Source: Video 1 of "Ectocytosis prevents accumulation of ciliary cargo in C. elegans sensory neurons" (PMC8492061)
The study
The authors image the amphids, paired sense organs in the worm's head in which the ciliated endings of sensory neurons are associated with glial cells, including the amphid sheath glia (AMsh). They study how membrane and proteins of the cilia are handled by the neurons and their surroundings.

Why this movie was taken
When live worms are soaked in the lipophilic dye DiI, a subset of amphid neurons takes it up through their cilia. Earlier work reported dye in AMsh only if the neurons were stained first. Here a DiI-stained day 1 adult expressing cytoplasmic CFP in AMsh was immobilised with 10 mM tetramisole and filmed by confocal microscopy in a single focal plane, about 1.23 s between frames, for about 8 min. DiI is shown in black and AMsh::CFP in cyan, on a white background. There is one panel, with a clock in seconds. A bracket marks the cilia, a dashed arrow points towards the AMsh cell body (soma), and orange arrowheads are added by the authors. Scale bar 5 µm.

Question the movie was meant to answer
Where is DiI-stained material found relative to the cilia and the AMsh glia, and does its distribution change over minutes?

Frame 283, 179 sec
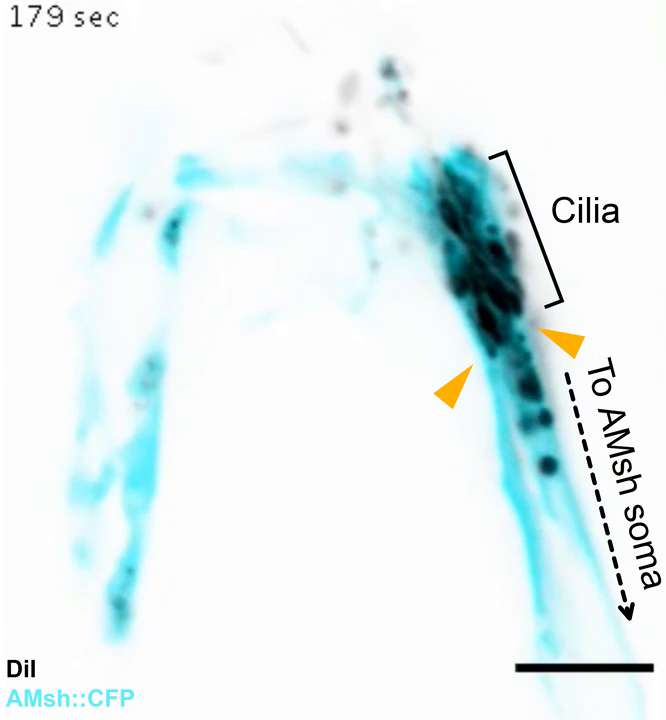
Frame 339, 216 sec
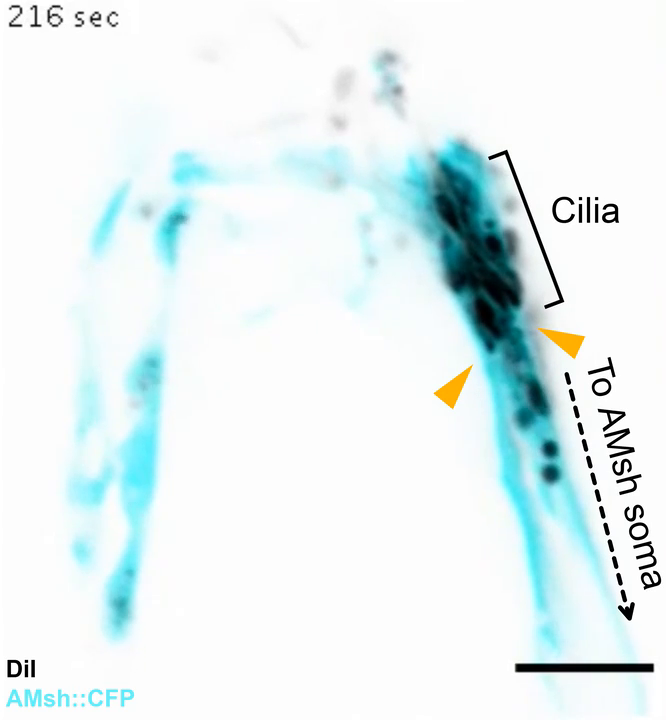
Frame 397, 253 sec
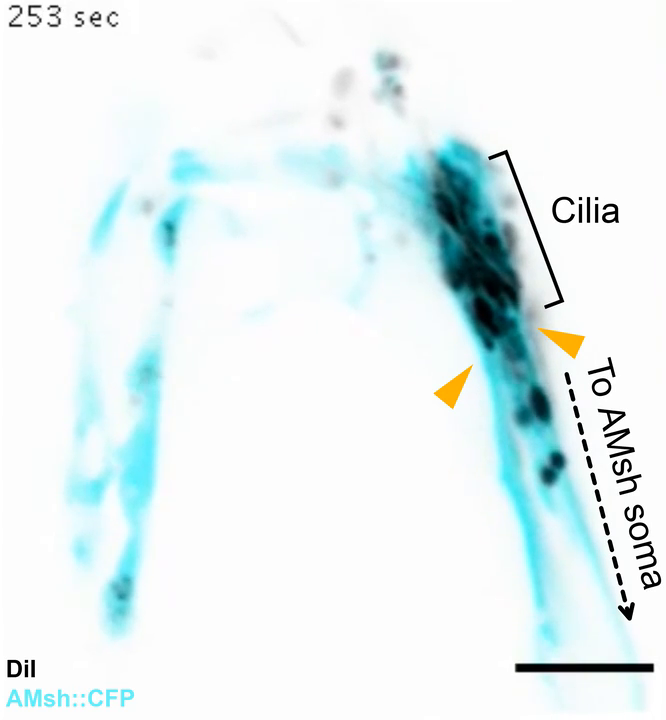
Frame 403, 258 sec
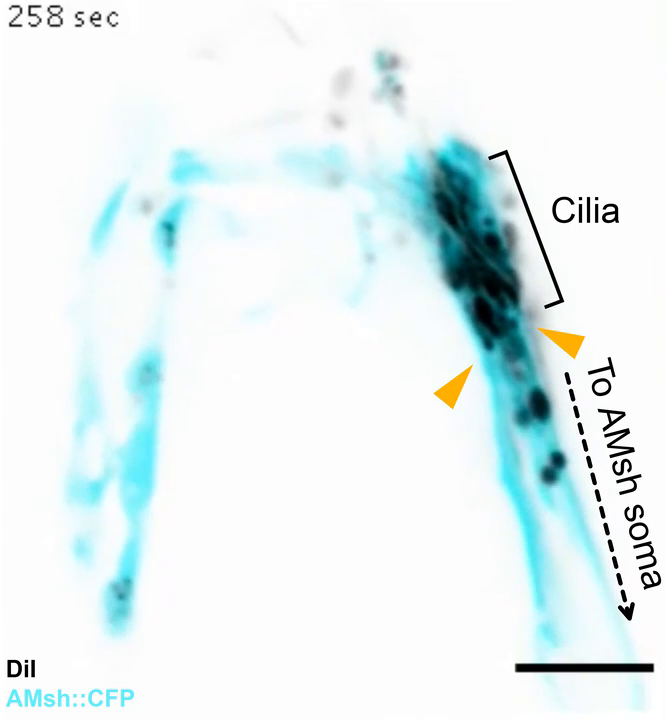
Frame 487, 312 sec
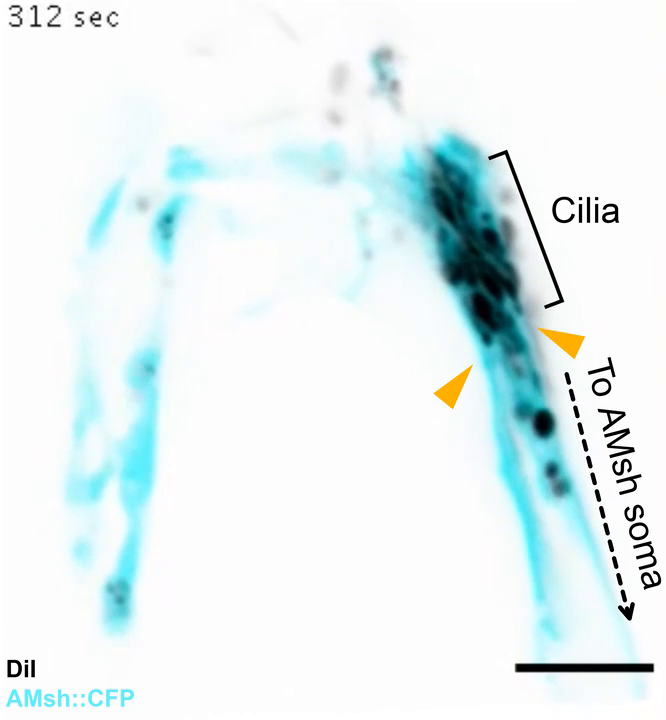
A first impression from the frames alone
A bulky stained compartment about 1 µm across changes shape and becomes isolated from the ciliary bases inside glial CFP. Seen: elongated DiI material behind the arrowheads rounds up by about 179 s, stretches into lobes (196-216 s), smooths into an oval (253 s), then becomes a very dark round body with glial CFP between it and the ciliary bases by 359 s. Known: AMsh takes up neuron-derived membrane, and small extracellular vesicles are the usual carrier discussed. Inference: one large piece of periciliary or dendritic membrane may be removed whole and compacted afterwards. The front extends first and the rear follows, which looks more like pulling than passive shedding. Scission and glial uptake are not resolved, and the body may already have been inside the glia at the start.

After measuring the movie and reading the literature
Micron-sized membrane piece separates beside sensory cilia
In one worm, one dye-stained piece of membrane just under 1 µm across behind the sensory cilia stretched, lost its visible link to the ciliary base and rounded into a dark ball inside the outline of the supporting glial cell, resembling the large-vesicle budding that the same paper describes in another neuron.

What cannot be tested comes first. This is one body, in one animal, in one focal plane, with a dye that marks every membrane. Neuronal origin, true scission, glial uptake and pulling all need markers or volumes that do not exist for this movie.

The visible event is real. Stained material extends behind the ciliary bases as a string of blobs. A bead leaves its tip, the rest divides into two lobes, and by about 185 s the rear lobe is a rounded body. It draws out to 1.5-1.6 µm at 220-240 s and rounds to about 0.9 x 0.8 µm. Behind it the stain drops between 205 and 216 s, but faint strands persist and the gap never reaches background. Of three bodies seen leaving the column, only this one approaches 1 µm; the bead is about 0.6 µm and the third was not sized.

The late blackness is not a change in display gain, because a pale neighbour stays constant. Rounding would concentrate the dye, but integrated darkness varies by about a third, so conservation is not shown and focus may contribute. The front does lead and the rear does catch up, but the lead is about 0.24 µm, and recoil of a stretched membrane would look the same. CFP surrounds the body in the plane, yet its inside is unreadable.

Of four companion movies, one repeats large-piece separation: Video 6, in both annotated events. Even there the second piece stays lumpy and does not compact in the same way. Videos 4, 5 and 9 show small bodies or fragments at the frames viewed. Detachment of periciliary membrane is therefore the likeliest reading, at about 60%, with an already internalised body as the main rival.

The paper covers most of it. The caption says fragments detach from ciliary regions and are trapped by glia at the arrows. The text describes micron-sized basal ectosomes forming by elongation, tubule narrowing and scission beside AMsh, with diameters plotted. The first reader's premise that only small vesicles are discussed is wrong. Of the proposed perturbations, glial DYN-1(K46A) leaves protrusions attached, while ced-10(n3246) did not affect DiI export. AFD fragments taken up by the same glia are smaller and much faster.

What is left is small: one near-micron piece in a dye-stained animal apparently without overexpressed ciliary cargo.

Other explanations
1. Already a phagosome or endosome inside AMsh, deformed while leaving the crowded base (about 22%). For: CFP lies around it; shape can change without scission. Against: part of a column continuous with the ciliary bases at 0-120 s in this plane. Seen in one plane only; an out-of-plane gap is untested.

2. Stained membrane or swelling inside a dendrite that never leaves the neuron (about 8%). For: dark blobs lie along stained dendrites in Figure 1C; a small fast body at frames 215-257 looks grey in a CFP-poor strip. Against: this body lies in a CFP-rich band and ends surrounded by CFP. Not excluded.

3. Overlapping vesicles or focus change mimicking one deforming body (about 9%). For: two lobes at 309-315; integrated darkness varies by about a third; vesicles change darkness on moving. Against: outline, length and position change smoothly for over 100 s.

4. Drift, splice or display artefact (about 1%). Drift corrected, displaced exposure isolated, stationary neighbour stable.

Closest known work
Nearest, opened: PMC8492061 (source paper). Same neuron-to-AMsh export, same size class and the same elongation, neck and scission in Video 6. Differs: overexpressed GCY-22 in ASER, a neuron outside the DiI-stained set. Left as new: one DiI-stained body, without known cargo overexpression, that stretches and then rounds.

PMC8079151 (Raiders et al. 2021, opened): AMsh engulfs AFD microvillar fragments, 541 ± 145 nm, 0.8 events/min, 1.05 µm/s. Same glia; different neuron, smaller and far faster pieces.

PMC11217292 (Xie et al. 2024, opened): neurites pinch off kinesin-filled pieces that cephalic sheath glia engulf. Similar abscission and uptake; mutant kinesin, different glia.

PMC10023159 (Wang et al. 2023 exophers, opened): large neuronal vesicles engulfed by hypodermis, whose arf-6 and sec-10 are needed for efficient production. Different cell pair, several microns.

PMC12633741, PMC7043889, PMC12675366: search results only, not opened.

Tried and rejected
Phase-correlation drift returned about zero against visible drift; replaced by normalised correlation. First segmentation merged the body with the ciliary mass; replaced by local-background watershed. First pale-body track jumped to the dark body; redone as local maxima. Fixed-line kymograph missed the body. Automatic Video 6 sizing also detects the printed bracket and arrow, merges the arrow with the piece at frames 357-365, and uses a bar length read from a threshold crossing, so those sizes are approximate. CFP inside the body failed because of clipping. My earlier claim that integrated darkness is preserved is withdrawn.

